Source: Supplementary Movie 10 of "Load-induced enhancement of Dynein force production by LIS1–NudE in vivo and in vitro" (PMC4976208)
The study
The authors hold single lipid droplets in living COS1 cells with an optical trap. Droplets are carried along microtubules by the motors kinesin-1 (toward plus ends) and dynein (toward minus ends). They ask how these motors respond to an obstacle and which dynein cofactors matter.

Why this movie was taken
It is one of several example recordings of droplets in the trap, apparently in cells without knockdown (not stated for this file). A moving droplet is caught by an unmoving, moderate-power trap. Single-panel differential interference contrast (DIC) image, no fluorescent marker; lipid droplets show a light side and a dark side. The printed label "Plus Ends" marks the plus-end direction; in these cells plus ends mostly point to the cell periphery. The trap position and the trapped droplet are not marked in the first frame. The upper-right clock runs from about 19:12:28 to 19:12:43, about 15 s; its right edge is cut off. A second printed number is hard to read. Scale bar 1 µm.

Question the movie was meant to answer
How does a droplet held in the trap behave over time, and in which direction does it move, if any?

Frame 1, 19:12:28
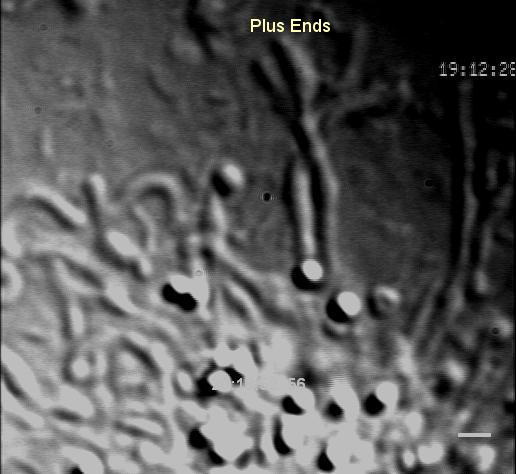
The COS1 cell keeps its neutral lipid in droplets, whose refractive index makes them stand out sharply in this unlabelled DIC view and also lets an optical trap grip them. Droplets cluster deep in the cytoplasm beneath a region of curved, worm-like organelles, probably mitochondria, while a few sit singly at the edge of the thin, organelle-poor cytoplasm that leads toward the plus ends, probably the periphery. Long straight strands run along that axis, and one droplet sits at the base of such a strand. These may be elongated mitochondria or other structures lying along the tracks; single microtubules and motors cannot be seen here.

From other work, each droplet carries both kinesin-1 and dynein, so it can travel either way, pause or reverse. A stationary trap acts as a spring-like obstacle: the farther the motors pull the droplet from its centre, the harder it pulls back. The droplet's response could therefore show whether its motors stall, let go, or persist, and whether it then changes direction.

At this moment the droplets are spread between the crowded interior and the clearer outer cytoplasm. A single frame cannot show which are moving, which is held, or which motor is engaged.

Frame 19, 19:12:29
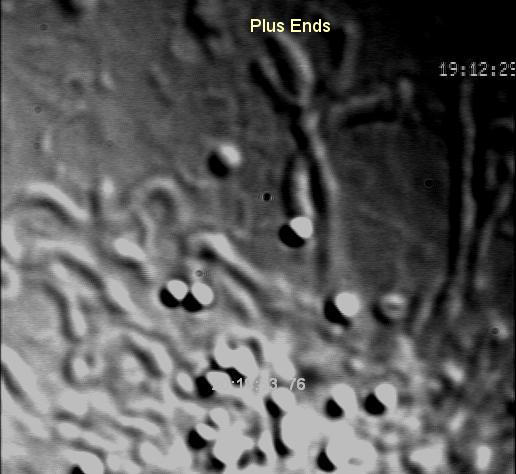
A lipid droplet is travelling toward microtubule plus ends, and kinesin-1 is the likely driver. The droplet at the base of the long strand advances just over 1 µm in about a second, always in the same direction, while its nearest neighbour barely moves, so the whole cell has not shifted. It starts at over 1 µm/s, within the range of motor transport, and slows to roughly half that. Rising load, fewer engaged motors or local crowding could each explain this; nothing yet shows that the trap has caught it.

The inner strand's near end advances with the droplet, so it is probably a flexible organelle rather than a fixed structure along the track, as I suggested earlier. The droplet may be tethered to it, and a shortening organelle could be pulling it.

A second isolated droplet also creeps plus-endward, about half a micrometre, while two overlapping droplets deeper in separate sideways. Droplets in one cytoplasm are therefore moving independently.

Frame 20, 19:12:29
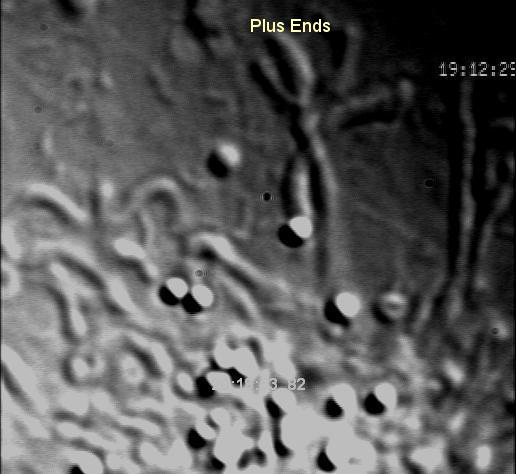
The leading droplet has barely advanced, and its motors have not visibly reversed. Any plus-endward step is a few hundredths of a micrometre at most, no bigger than the tiny shifts of the paired droplets deeper in and the isolated droplet nearer the plus ends. If the second printed number counts hundredths of a second, only about 0.06 s has passed. Even at the half-micrometre-per-second pace noted earlier, kinesin-1 would carry the droplet only about 30 nm, a few of the 8 nm steps it is known to take. Continued slow transport and the start of a stall therefore look the same here.

The droplet still touches the near end of the inner strand, so a tether between them remains possible. It has not been pulled back toward the cell interior, so nothing yet indicates that dynein has taken over or that the trap is holding it.

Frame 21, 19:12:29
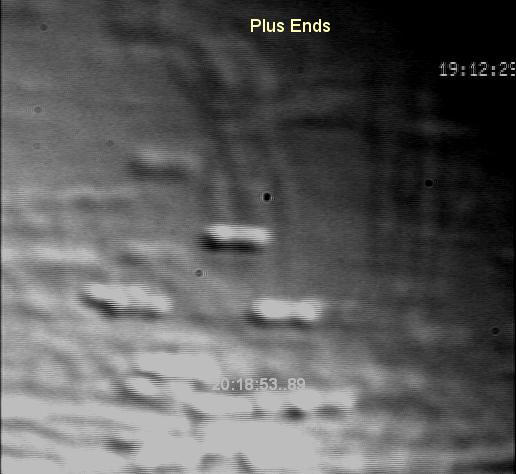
Motor transport paused as far as we can tell: the whole cell has been moved, probably by the experimenter shifting the stage to bring a droplet to the fixed trap. The leading droplet, its neighbour, the overlapping pair and the isolated droplet are all displaced sideways by about two droplet diameters and smeared into streaks of similar length, while specks in the optical path stay put. If the second clock counts hundredths, this took about 0.07 s, far faster than kinesin-1 or dynein moves cargo, and across the plus-end axis rather than along it.

The droplets keep roughly the same spacing, so any motor-driven step is hidden by the blur. No visible droplet lags behind or stays sharp, as one firmly held by the trap would be expected to, so capture is not yet evident. The organelle strands are too blurred to test the suspected tether. From here, droplet motion must be judged against its neighbours.

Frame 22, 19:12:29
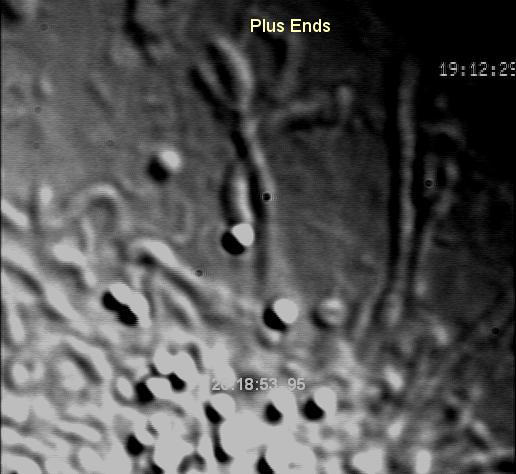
The lipid droplets have come through the displacement with their arrangement in the cytoplasm essentially intact, but the leading droplet gives a first hint that the trap has caught it. It, its neighbour, the overlapping pair and the isolated droplet are sharp again, each lying within its earlier streak, so the cell has stopped moving quickly. My earlier suggestion that transport paused went too far: the blur only hid it.

The rest of the cell has shifted about 1.8 µm sideways, while the leading droplet lags it by roughly 80 nm, sideways and slightly minus-endward. Kinesin-1 could have carried it 30-60 nm the other way, toward the plus ends, in the 0.13 s or so since the blur began, so its own transport does not explain the lag. A trap tugging on the droplet as the cytoplasm was moved past would. Neither free droplet lags sideways to the same extent, though the step is only about a tenth of a diameter.

The leading droplet still abuts the near end of the inner strand. The strand's body moved with the cell rather than lagging with the droplet, so any tether between them must be flexible. No dynein-driven run toward the cell interior is visible.

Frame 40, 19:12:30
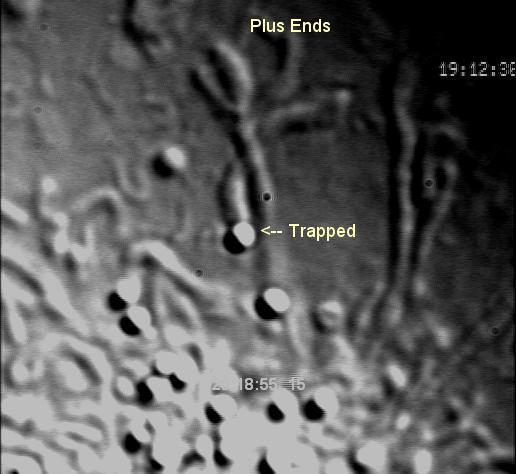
The optical trap now holds the leading droplet, and its plus-endward run has stopped. The authors mark this droplet as trapped, and over about 1.2 s (the second clock now clearly reads hundredths of a second) it shifts only slightly sideways. At its earlier half-micrometre-per-second pace it would have gone roughly 0.6 µm.

Kinesin-1 may be stalled, pulling against the trap's restoring force, or it may have let go, leaving the droplet resting near the trap centre. There is no clear snap back or minus-endward run, so neither detachment under high load nor a dynein takeover is evident. The adjoining strand keeps its contact and shape, so a tether could also help restrain the droplet.

Transport continues elsewhere. The nearest neighbour, almost still at first, moves about a third of its diameter plus-endward and a quarter sideways, nearly all in the last 0.6 s. The overlapping pair slides apart. The arrest is therefore local to the held droplet, as expected if the trap causes it.

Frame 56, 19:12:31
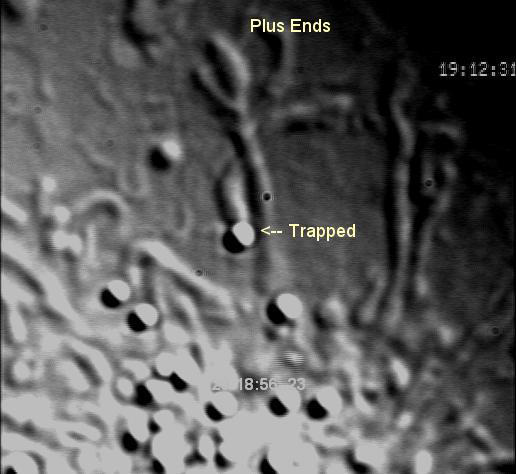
The held droplet stays arrested: over 1.1 s it makes no net plus- or minus-endward progress, shifting by no more than a few hundredths of its diameter. Dynein has therefore not produced a visible reversal after more than two seconds of holding. Kinesin-1 may still be pulling against the trap, or its motors may bind and release repeatedly without escaping. A small pull and snap-back would be hard to see at this scale. The adjoining strand keeps its contact, so a tether is not excluded.

The nearest free droplet gives up part of its recent plus-endward gain, moving mostly sideways and slightly minus-endward. Most of this happens in the first 0.2 s, followed by slower sideways drift. Dynein could contribute, but a shifting track or organelle fits the sideways path equally well. The overlapping pair separates until a gap opens, and the isolated outer droplet edges plus-endward. Stillness remains specific to the trapped droplet.

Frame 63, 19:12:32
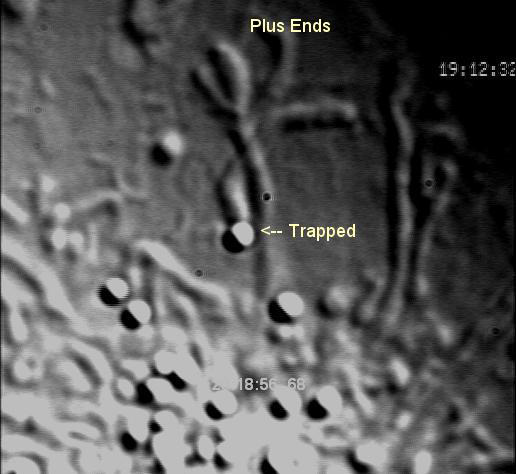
The trap still holds the droplet without visible escape or reversal. Over 0.45 s it moves no more than the frame-to-frame jitter, and its contact with the strand persists. Dynein has therefore not carried it minus-endward after roughly 2.7 s of holding. Kinesin-1 stalled under load and a droplet with its motors mostly detached remain indistinguishable, because no pull-and-return cycle can be resolved.

The free droplet pair is livelier. The two members close their gap within about 0.2 s as they shift toward each other, then the outer one backs away while the inner one ends about a quarter diameter sideways. This to-and-fro weakens any idea of steady separation; it could reflect brief motor pulls or jostling by neighbouring organelles. The isolated outer droplet edges slightly plus-endward, and the nearest neighbour barely moves.

Beyond the held droplet, a crosswise, probably mitochondrial strand straightens and becomes sharper, perhaps by moving into focus. The surrounding cytoplasm stays active while the trapped droplet does not move.

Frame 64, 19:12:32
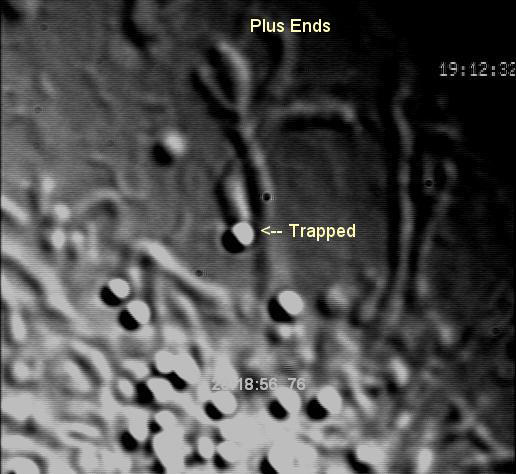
The trapped droplet remains arrested, with no visible escape, snap-back or minus-endward run. Only 0.08 s has passed, in which even kinesin-1 at the earlier half-micrometre-per-second pace would move a free droplet about 40 nm, so this interval adds little evidence on whether its motors are stalled or detached. The droplet keeps its contact with the inner strand, leaving a tether possible.

The free droplets also stay put within jitter: the pair and the isolated outer droplet shift by only a small fraction of their diameter. Over so short a time their stillness does not mean their transport has stopped, and the trapped droplet's stillness cannot be credited to the trap from this interval alone.

The crosswise, probably mitochondrial strand bows slightly at its far end, so its straightening may have been a passing flex. The outer strands look fainter because the whole image dims, not because the organelles thin or retract.

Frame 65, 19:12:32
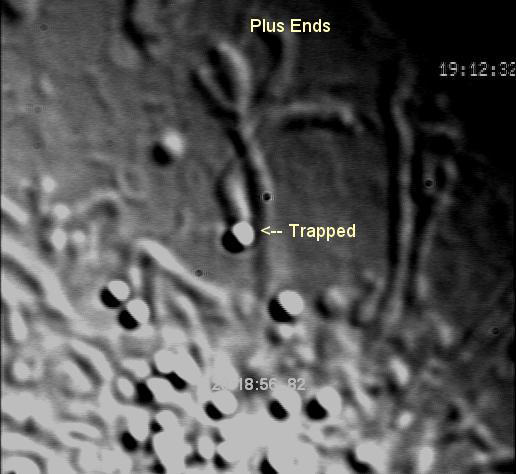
The trapped droplet is still arrested, with no escape, snap-back or dynein-driven run toward the cell interior. Only 0.06 s has passed, so this interval mainly extends the hold to nearly 3 s. The droplet keeps its place and its contact with the inner strand. At its earlier pace kinesin-1 would have moved it only about 30 nm, so a stalled motor, a detached one and a tether all remain possible. Dynein may be attached without winning, or not engaged at all; the droplet's position cannot tell us which.

The free pair, the nearest neighbour and the isolated outer droplet also stay put within jitter, so nothing here sets the trapped droplet apart. The outer strands regain contrast without changing course, which supports the earlier reading that their fading was optical, not organelle retraction.

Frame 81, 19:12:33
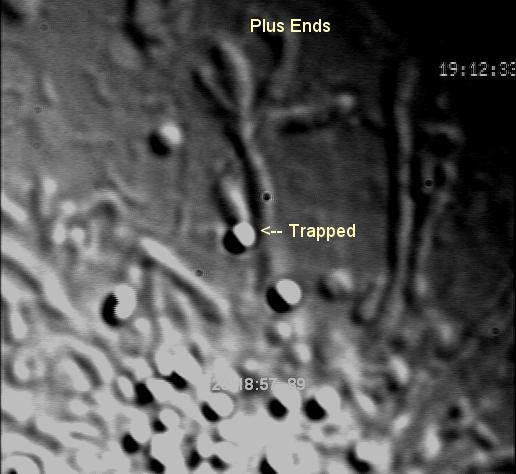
The trapped droplet makes its first abrupt move, a small one that looks like the trap pulling it back. After creeping perhaps 30 nm plus-endward, it jumps about 60 nm minus-endward and sideways between two frames, some 0.8 s into this 1.07 s interval, then stays put near where it was first caught. Its neighbours, strands and the rest of the cell do not jump with it. In other trapping of COS1 droplets, those that fail to escape fall back to the trap centre at high speed (PMC6335402), so kinesin-1 was probably pulling and let go. The jump is only a fourteenth of a diameter, and a slipping tether to the inner strand, which the droplet still touches, fits too. Nearing 4 s, the hold shows no escape and no dynein-driven reversal.

The nearest neighbour advances about a third of its diameter plus-endward, slowly at first and fastest in the last 0.2 s, as expected if kinesin-1 engages late. The isolated outer droplet creeps steadily the same way. In the pair, the inner droplet slides sideways beneath the outer one, then the two overlap almost completely. They probably pass at different depths; fusion cannot be judged from this projection. The crosswise, probably mitochondrial strand tilts as its far end swings plus-endward, showing the cytoplasm remains active.

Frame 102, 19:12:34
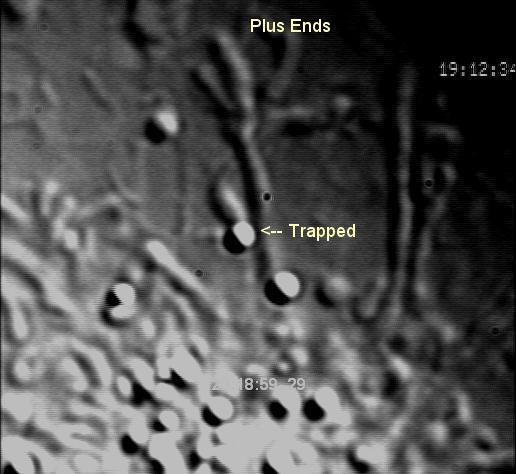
The trapped droplet remains arrested for another 1.4 s, taking the hold past 5 s with no escape, no dynein-driven reversal and no repeat of the quick return just seen. The adjoining strand leans slightly while the droplet keeps its place and contact, so this flexing does not visibly drag it. If kinesin-1 let go at that return, any rebinding has not yet pulled the droplet visibly plus-endward again, and a tether still cannot be excluded.

Plus-end transport continues nearby in bouts. The nearest neighbour advances about a quarter of its diameter, mostly in the first 0.7 s, then pauses. The isolated outer droplet creeps, then covers nearly half its total advance in the last 0.2 s. Their different timing fits independent motor engagement better than a common cytoplasmic flow, though local jostling may contribute.

The pair briefly looks like a single droplet as the inner one blurs out of focus, then two lobes reappear, which argues against fusion and supports the earlier idea that they pass at different depths.

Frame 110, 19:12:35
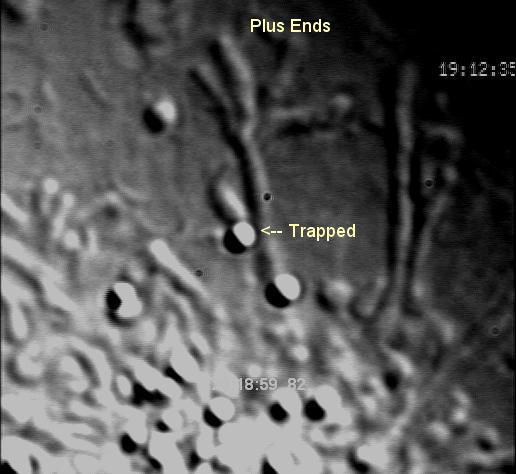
The trapped droplet stays arrested for another 0.53 s, taking the hold to nearly 6 s, while transport continues farther out. It shows no clear pull, snap-back or dynein-driven reversal and keeps its contact with the inner strand, so stalled kinesin-1, released motors and a tether all remain possible. At its earlier half-micrometre-per-second pace, a free run would have covered about 0.25 µm.

The isolated outer droplet advances about a third of its diameter plus-endward, fairly steadily with perhaps a brief lull midway, and faster than its earlier creep. Kinesin-1 is probably driving it. The nearest neighbour stays paused, any minus-endward slip being close to jitter, so the cytoplasm is not flowing outward as a whole.

The overlapping pair rocks rapidly, then the inner droplet ends slightly displaced sideways; their lobes come and go without clear fusion. Organelles in the deeper cytoplasm also rearrange, and their jostling may move the pair without directed motor runs.

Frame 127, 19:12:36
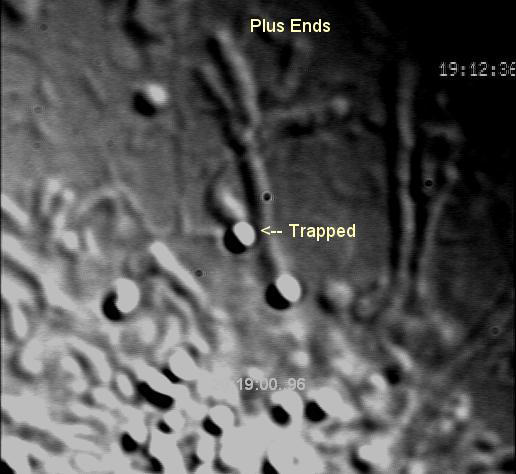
The trapped droplet stays arrested for another 1.1 s, taking the hold to about 7 s, with no visible escape, quick return or dynein-driven run toward the cell interior. At its earlier half-micrometre-per-second pace it would have gone more than 0.5 µm. Stalled kinesin-1, released motors and a tether all still fit. The adjoining strand bends slightly beside it without moving it. Faint thin lines, possibly ER tubules, also become visible nearby, and one seems to reach the droplet, so the strand may not be its only contact.

The isolated outer droplet advances about 0.5 µm, half its diameter, plus-endward. It creeps in small steps with brief pauses, then covers about half that distance in the last 0.2 s at more than 1 µm/s, swerving sideways by nearly as much. Such a burst fits kinesin-1 engaging more firmly, perhaps on a differently angled track, though the flexing organelles may nudge it. The nearest neighbour stays paused, so stillness is not unique to the trapped droplet. The overlapping pair keeps rocking as its lobes come and go, with no net separation.

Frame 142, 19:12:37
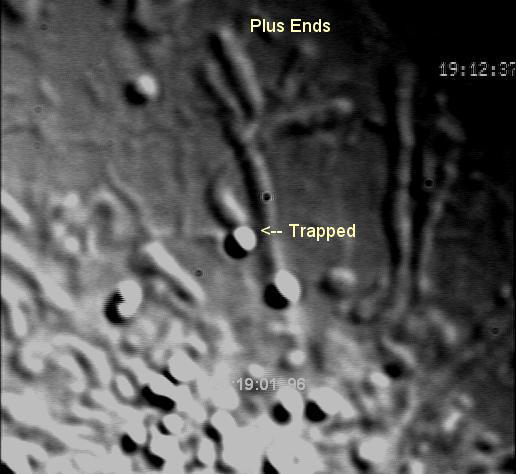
The trapped droplet gives its first sustained hint of minus-endward movement, though not a clear reversal. It holds still for about 0.2 s, then shifts toward the cell interior by about 0.15 µm, a sixth of its diameter: roughly 60% by 0.4 s and the rest over the next half second, and it keeps that displacement. The nearest neighbour only wavers by less than 0.1 µm and the deeper droplets do not follow, so the whole cell did not move. Had kinesin-1 simply let go, the trap should have returned the droplet in a single quick jump, as it seemed to do about four seconds earlier. This slower shift that does not relax fits dynein pulling against the trap better. The adjoining strand stays in contact, so an organelle push or pull fits too, and one small step after nearly 8 s of holding cannot separate these.

Plus-end transport continues outside the trap. The isolated outer droplet advances about a third of its diameter and as far sideways; it carries on for the first 0.3 s, pauses, then resumes. A faint rounded body beside the nearest neighbour, perhaps a vesicle or out-of-focus droplet, also moves plus-endward. The overlapping pair keeps rocking without separating.

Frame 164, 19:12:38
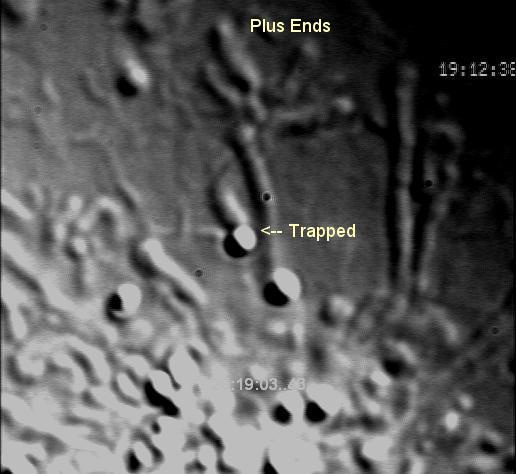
The trapped droplet does not follow up its small minus-endward step. Over another 1.5 s, taking the hold past 9 s, it stays in place; any shift is a slight plus-endward one close to jitter. Dynein, if it pulled, has not built a sustained run, and an organelle nudge could also have made that step. The trap does not draw the droplet back either, so something still holds it off its earlier position. The adjoining strand keeps its contact.

The isolated outer droplet first drifts sideways, makes no plus-end progress for most of the interval, then jumps about 0.3 µm, a third of its diameter, plus-endward in the last quarter second. That burst fits kinesin-1 engaging abruptly. The nearest neighbour takes a smaller net plus-endward step, about a tenth of its diameter, slightly earlier, so the two are probably driven separately. The pair keeps rocking in place.

At the fork on the plus-end side of the outer strand, the thin link between its two parts gives way to a gap, with a rounded, brighter end just below it. The strand may be flexing or leaving focus; fission cannot be judged.

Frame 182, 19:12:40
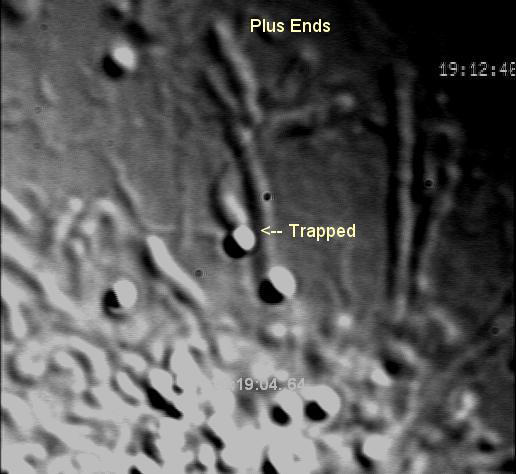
The trapped droplet remains arrested for another 1.2 s, taking the hold past 10 s, and its earlier minus-endward step still has no sequel. Neither dynein nor kinesin-1 produces visible net travel, but opposing or repeatedly released motors could still be active below this resolution. Its contact with the strand persists.

The isolated outer droplet continues the burst that began in the last interval. It advances roughly two thirds of its diameter, plus-endward and sideways, covering more than half its plus-end gain in the first 0.4 s and nearly stopping by the end. Kinesin-1 probably drove the run, which may then have ended by detachment or crowding. The nearest neighbour edges slightly plus-endward, then sideways in the last 0.4 s. Their different timing again argues against bulk flow.

At the fork, the two parts of the outer strand stay slightly offset, with a dim gap above the lower part's rounded end. A gap lasting over a second makes a passing flicker less likely, but overlap of two organelles, a bend out of focus and fission remain possible. The pair shows no net separation.

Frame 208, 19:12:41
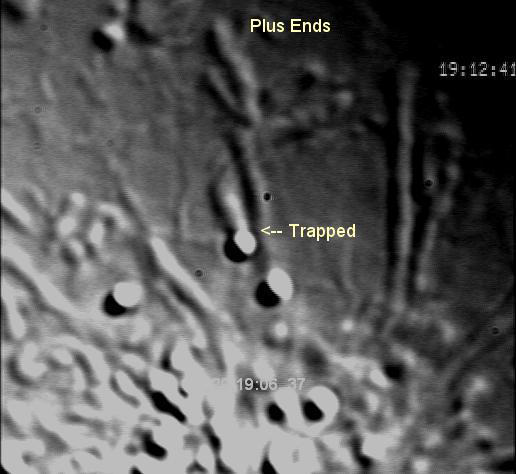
The trapped droplet edges further toward the cell interior, by about 0.1 µm, mostly between 0.5 and 1.2 s into this 1.7 s interval, and keeps the gain. With the hold near 12 s, it now sits about a quarter of a micrometre minus-endward of its place before the first such step. It shows no snap back and no sustained reversal. Holding a growing offset without relaxing fits dynein pulling against the trap better than kinesin-1 merely letting go. The nearest neighbour, which is not marked as trapped, also slips slightly minus-endward, but only in the last 0.3 s, after most of the trapped droplet's shift. A common local shift of cytoplasm or track is therefore a weaker explanation, though the strand, which stays in contact, could still be pushing.

The isolated outer droplet quickly resumes plus-end travel, covering about three quarters of its diameter fairly steadily, with sideways drift. Its near-stop was thus a pause rather than the end of the run, as expected if kinesin-1 rebinds or stays engaged. This opposite movement rules out a whole-cell shift.

A rounded body deeper in the cytoplasm sharpens and then fades, probably passing through focus. The outer strand still looks interrupted at the fork, where flexing, overlap or a focus change could each explain the gap.

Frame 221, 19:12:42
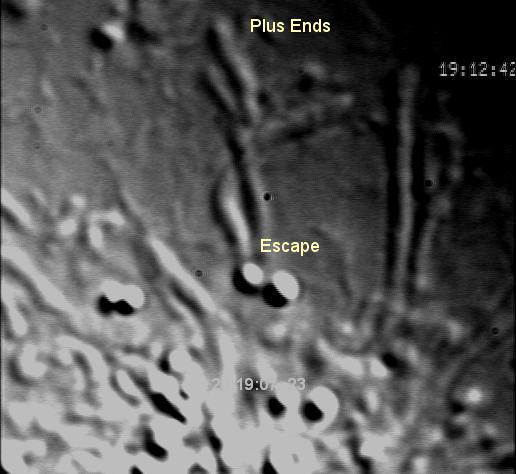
The trapped droplet escapes toward the cell interior, a clear reversal after about 12 s of holding, and dynein is the likely driver. It barely moves for the first quarter second, then travels about one diameter minus-endward over roughly 0.6 s, at well over 1 µm/s, with slight sideways drift and no return. If kinesin-1 had simply let go, the trap would have drawn the droplet to its centre in a quick snap and held it there; this sustained departure fits active pulling better. The earlier small minus-endward shifts may have been dynein attempts, though that is a guess. In other work on COS1 droplets, dynein's forces and persistence grow over successive attempts under load (PMC6335402).

The adjoining strand's thick end lags behind, leaving a faint thread to the droplet. The strand is therefore probably being stretched or left behind rather than pushing the droplet inward, and any tether did not prevent escape.

The nearest neighbour shares the sideways drift, about 0.2 µm, but moves little minus-endward, and the isolated outer droplet stays almost still. A local sideways shift may affect both neighbours, but bulk flow does not explain the inward run. The overlapping pair quickly shows two lobes again, still arguing against fusion.

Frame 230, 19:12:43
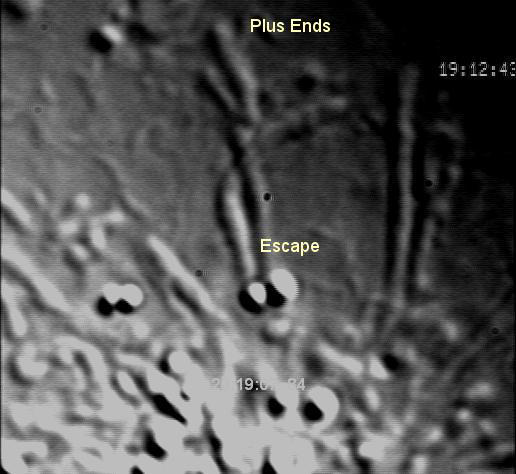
The escaped droplet continues its minus-endward run, which strengthens the case for active pulling, most likely by dynein. Over 0.61 s it moves steadily toward the cell interior by about two thirds of its diameter, without a snap back or a plus-end turn, and slides past its nearest neighbour. The neighbour holds its place or edges very slightly plus-endward, so inward flow does not carry the pair.

The run is slower than at the start of the escape, even though a trap usually grips weakly once a droplet is well off-centre. Drag from an attached organelle, crowding beside the neighbour or fewer engaged dyneins could each slow it.

The strand's near end now extends inward and straightens as the droplet advances. This favours a tether through which the droplet pulls the strand, rather than the strand being left behind, as I suggested earlier. An independently moving strand drawing the droplet along remains less likely but possible.

